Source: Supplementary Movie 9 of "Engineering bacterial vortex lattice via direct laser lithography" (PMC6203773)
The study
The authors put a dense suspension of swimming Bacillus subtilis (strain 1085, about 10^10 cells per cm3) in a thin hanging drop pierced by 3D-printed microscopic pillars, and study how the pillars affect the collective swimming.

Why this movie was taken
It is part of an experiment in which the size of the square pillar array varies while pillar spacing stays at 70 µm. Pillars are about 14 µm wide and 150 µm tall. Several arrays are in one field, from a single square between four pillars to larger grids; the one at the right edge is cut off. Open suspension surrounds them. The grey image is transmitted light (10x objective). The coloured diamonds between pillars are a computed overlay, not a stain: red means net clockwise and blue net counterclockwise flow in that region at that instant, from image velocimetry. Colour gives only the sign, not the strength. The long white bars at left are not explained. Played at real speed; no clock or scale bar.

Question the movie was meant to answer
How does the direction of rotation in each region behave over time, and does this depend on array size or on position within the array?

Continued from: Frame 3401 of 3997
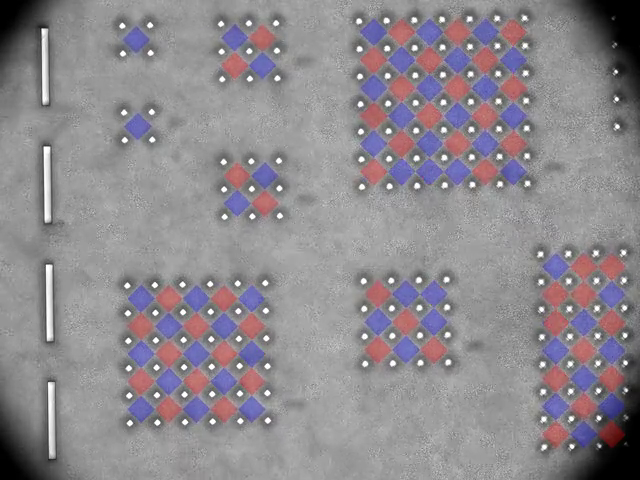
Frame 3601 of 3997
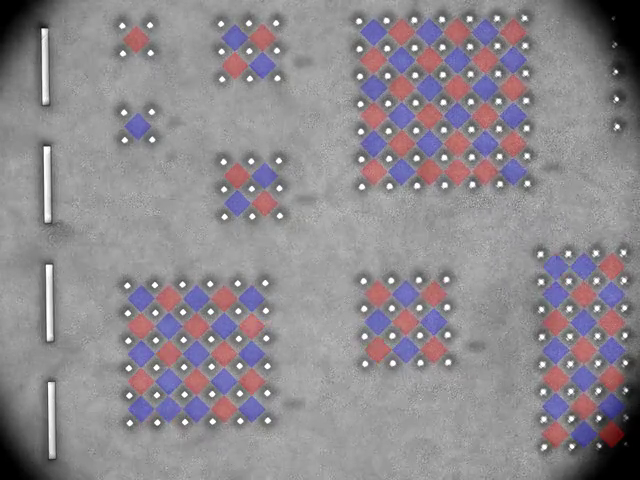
The bacterial vortices re-lock around their neighbours in no fixed order. In the cut-off array, the three-vortex reversed domain broke up unevenly: the corner and its two edge vortices wavered, and the interior vortex behind them was drawn in for about 50 frames. The visible array then alternated fully for an instant before the corner slipped again, and it now turns counterclockwise like both neighbours. So the corner did not merely recover last; with only two supporting neighbours it is probably also the easiest to lose again.

The 3×3 does show recovery from the centre. Its rim lost step and the centre turned counterclockwise for about 50 frames; the centre then returned to clockwise, the edges followed and the last corner restored full alternation. So this centre can lapse but still re-entrain the rim, unless outside flow simply calmed.

In the 5×5, one corner stayed reversed for about 50 frames, an interior vortex flickered as that corner recovered, and the edge beside it is now the misfit. The 6×6's edge misfit healed and the array alternated fully for much of the interval, but the next edge vortex has slipped, so that side stays vulnerable. Both 2×2 arrays regained their phases after brief lapses. One isolated vortex reversed twice and ends clockwise; the other held.

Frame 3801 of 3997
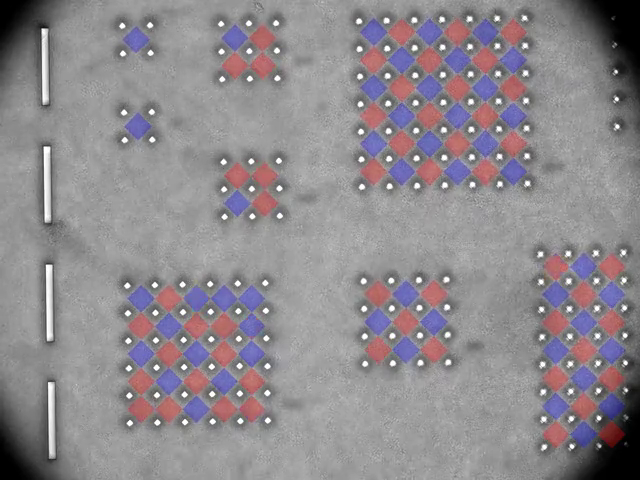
The bacterial vortices in the 5×5 are repeatedly losing step at one corner, and here the disturbance reaches the core. The corner and its two adjoining edge vortices first formed a reversed domain, which broke up, and that side briefly alternated correctly. Now a different trio opposes the lattice: both edge vortices and the interior vortex touching them. This trio counter-rotates along its shared sides, so mutual drag may hold it together. The corner turns counterclockwise like both edges and may lag behind them. Two corners on the opposite side are also out of step, so the core is not reliably protected.

The 6×6 went the other way and now alternates throughout, after slips at only a few border sites. The visible cut-off array does too; its corner rejoined early, and that corner and the edges beside it lapsed only briefly afterwards. In the 3×3, one corner kept slipping, often with an edge beside it, around an apparently clockwise centre, before the rim recovered. The lower 2×2 lost and regained alternation before slipping again, while the upper lost one corner only late. Both isolated vortices end counterclockwise.

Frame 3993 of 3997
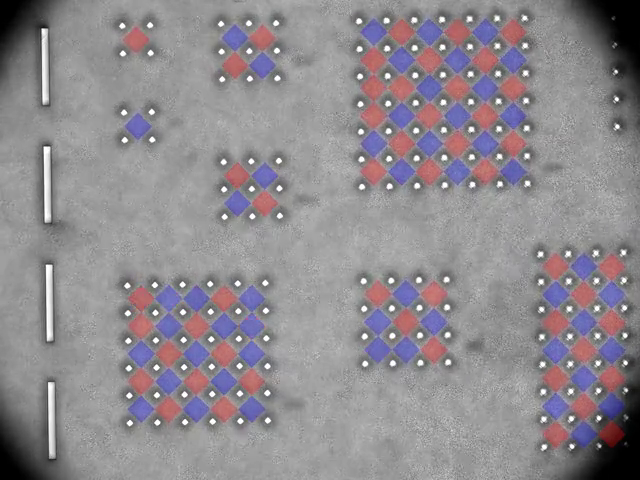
The bacterial vortices in the 5×5 recovered their phase twice here, but not from the core outward. The first disturbance wandered along the row just inside one edge, its interior lapses outlasting the reversed corners on the opposite side. A second then took two edge vortices and interior ones near another corner; its border members rejoined first, the interior last, and the array alternated fully for about 40 frames. That corner and its adjoining edge have since traded senses, and all three mismatches are now on the border. So the core can be breached for many frames, and its neighbours do not always pull it back quickly.

The 6×6 slipped only at scattered rim sites and ends with one edge misfit; the visible cut-off array is fully alternating. Both, like the 5×5, finish in their starting phase. The 3×3's centre stayed clockwise, while one corner reversed, recovered, then reversed more lastingly.

The upper 2×2 regained alternation early and kept it apart from one momentary lapse. The lower passed through an all-counterclockwise state yet returned to its phase, so four vortices retain some memory. One isolated vortex reversed lastingly, the other held. Size and neighbours therefore favour recovery of a phase rather than prevent individual flips.

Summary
Swimming *B. subtilis* align and drag one another, and between pillars they circulate as roughly one vortex per gap. Opposite-turning neighbours stream the same way along shared sides, so coupling probably favours alternation. This was largely in place at frame 1. The 6×6, 5×5 and visible cut-off array lost vortices in patches, yet their regions were in the starting phase 93%, 96% and 95% of the time, and a majority always was. Full alternation was rarer (22%, 48% and 50%). The 6×6 came closest to losing its phase around 729, with 13 of 36 mismatched, and had a reversed border strip around 2150–2350; it fully alternated at 3801. The 5×5 repeatedly healed, including after its core was breached around 3801. The 3×3 centre was clockwise 94% of the time but lapsed repeatedly, for up to about 50 frames. The 2×2 arrays passed through like-turning and opposite states, but both alternated in their starting phase at 2593 and 3993. The isolated vortices reversed intermittently. Times are frame numbers, because no clock is given.

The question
Partly answered. Individual vortices reverse everywhere, but larger arrays here retain a collective alternating phase from frame 1 to 3993. Position matters: interior, edge and corner regions were in phase 97, 91 and 84% of the time in the 6×6, 98, 95 and 92% in the 5×5, and 94, 90 and 84% in the 3×3. The core is not immune (729, 1377, 3801). Array size matters less regularly. The 3×3 regions kept their starting sense 88% of the time, the 2×2 arrays 87 and 76%, the isolated vortices 79 and 72%. A companion recording of arrays in the same layout cautions against a simple size rule: its 6×6 lost its phase partway, while its 7×7 began disordered and became ordered. Neighbour coupling, outside turbulence and local film conditions remain unseparated, and flow strength is not shown.

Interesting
1. Faults cluster. An in-phase interior vortex slipped within 7 frames about 0.6% of the time with no mismatched neighbour, 4% with one and 9% with two or more; misfits healed faster when their neighbours were in phase. Three-vortex reversed domains at corners, as in the cut-off array at 2593 and 3401, fit this. The clustering is clear; coupling is a likely cause, but a shared outside disturbance would look similar. Test: measure signed circulation and ask whether a flip precedes its neighbour's.

2. The larger lattices kept one phase throughout. This could be collective memory or pinning by slight pillar irregularities. In the companion recording the 5×5, 3×3 and 7×7 mostly showed the same phase as the arrays in the same places here, as did the 6×6 at first, which hints at pinning if the pillars are the same; but an upper 2×2 mostly differed. Test: disperse the cells or suspend motility reversibly, restart repeatedly on the same pillars, and see whether the phase is random.

3. The isolated vortices turned counterclockwise 79 and 72% of the time, with at least 41 and 60 reversals. Chirality of swimming between unlike surfaces might bias them, but two squares make this weak. In closed wells the same strain reverses on its own when the well is large enough, and matched top and bottom surfaces were used there to remove a handedness bias [PMC11929451], so neither the flips nor the bias need come from outside flow. Test: film many isolated squares, then repeat between matched surfaces.

